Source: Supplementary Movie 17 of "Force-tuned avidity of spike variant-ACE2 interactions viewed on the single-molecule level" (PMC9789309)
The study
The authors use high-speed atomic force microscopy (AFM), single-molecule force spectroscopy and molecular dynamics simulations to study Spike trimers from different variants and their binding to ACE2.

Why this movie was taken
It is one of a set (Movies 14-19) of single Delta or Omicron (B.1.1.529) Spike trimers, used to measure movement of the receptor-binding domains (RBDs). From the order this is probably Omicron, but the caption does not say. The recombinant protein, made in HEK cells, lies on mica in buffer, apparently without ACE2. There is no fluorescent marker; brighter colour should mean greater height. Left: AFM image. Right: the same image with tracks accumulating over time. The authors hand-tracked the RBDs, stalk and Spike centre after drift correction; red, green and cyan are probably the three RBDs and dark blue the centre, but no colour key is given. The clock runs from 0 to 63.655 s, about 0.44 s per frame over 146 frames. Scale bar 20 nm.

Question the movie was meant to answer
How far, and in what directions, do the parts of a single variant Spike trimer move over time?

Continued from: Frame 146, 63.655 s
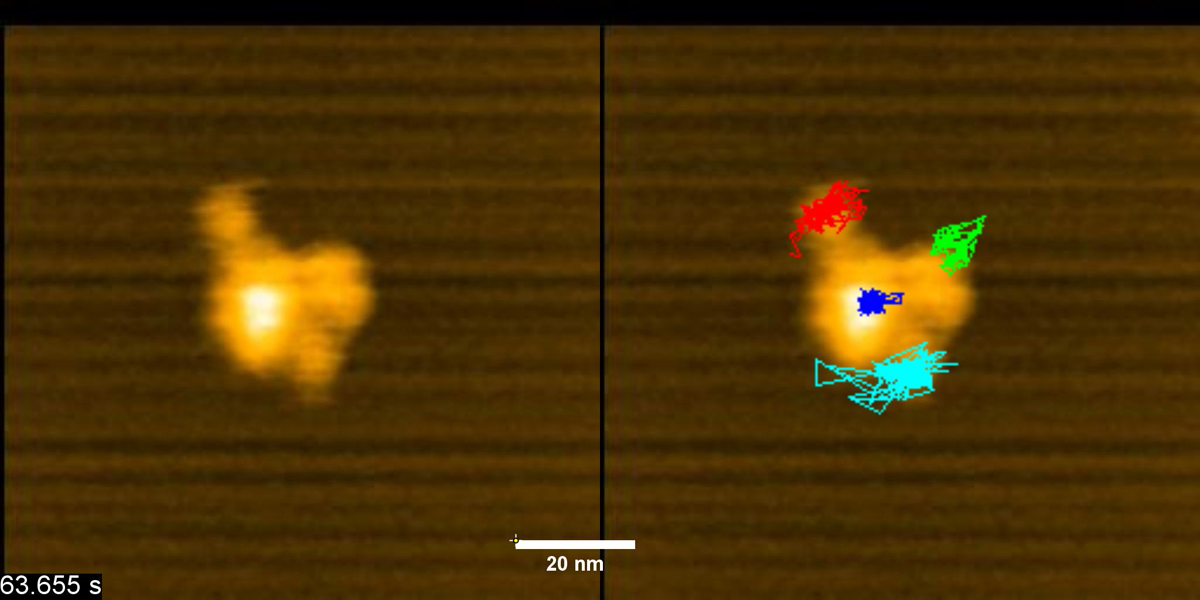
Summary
The Spike trimer behaves as a steady core, probably S2, carrying flexible outer parts that alternate between held and loose states. Its arms opened within 1.3 s. From about 11 s the side between the green- and cyan-tracked arms loosened repeatedly, and at 18.4 s the red–green cleft filled as well, then cleared within a second. From about 20 s the cyan-tracked segment was the most mobile part. At 32-36 s the whole trimer rearranged: the green arm became a lobe on a narrow neck (32.9 s), the trimer briefly compacted (34.7 s) and reopened, and the segment crossed to the red-side flank (36.0–36.4 s). It then shuttled between streaks and solid fingers, crossed again at 45.7 s, and packed smoothly against the green side from 50.5 to 53.6 s. A lobe was released at 54.4 s, and the segment ended beside the green arm. The red arm also lengthened from 42.6 s. The footprint averaged 540–610 nm² in every phase, so no S1 loss is seen. Thermal motion probably drives this, with mica catching the parts and the tip perhaps pushing them.

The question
The movie answers this partly. By 63.655 s the cyan track spans about 24 by 12 nm, mostly an arc around the core between the green- and red-side flanks. The red track spans about 13 by 13 nm, outward along its arm and toward the cleft. The green spans about 9 by 10 nm, and the centre about 8 by 4 nm. Much of the centre's scatter is alignment, because the whole trimer often moves with the image border, by nearly 6 nm at 16.7 s. The outer parts therefore move more than the centre, and unequally. The track follows the swing at 35.6–36.4 s but misses most movement within a scan, such as that at 27.7 s. Ten frames of the tracked panel repeat an older scan. Missing colour and variant labels, mica and the tip prevent reading these distances as free RBD hinging.

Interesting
1. The cyan-tracked segment swings over a wide arc, yet its end repeatedly stops about 17–21 nm from the peak (21.1, 27.7, 35.6, 40.4, 58.8 s). This suggests a tether of limited length, either an RBD arm or the stalk, which is known to have three hinges (PMC7665311). I am fairly confident of the tether, not of its identity. Trimers in Movies 14, 16 and 19 also show a far-swinging arm, so this is not peculiar to one particle. An RBD-specific nanobody or a stalk-truncated Spike could decide.

2. The green lobe, about 13 nm wide, nearly separates on a thin neck (32.9–35.6 s) and later rejoins. This could be much of an S1 subunit splaying reversibly, beyond RBD up/down motion. Other work supports reversible exchange between compact and loosely associated Spike trimers in solution (PMC10543594), though over hours to weeks. Confidence is low to moderate, because mica may spread the trimer. Disulfide-locked trimers under AFM would test it.

3. The cyan-side flank switches state every one to a few scans without a fixed rhythm, yet also closes for three seconds (50.5–53.6 s). RBD up–down states last about 0.3–0.6 s in single-molecule FRET of other Spike ectodomains (PMC8963877), so the fast switching could be RBD motion, weak mica contacts or both, and 0.44 s scans barely resolve it. Dwell times measured at faster scan rates, different tip forces and scan directions, and on other surfaces, would separate these.

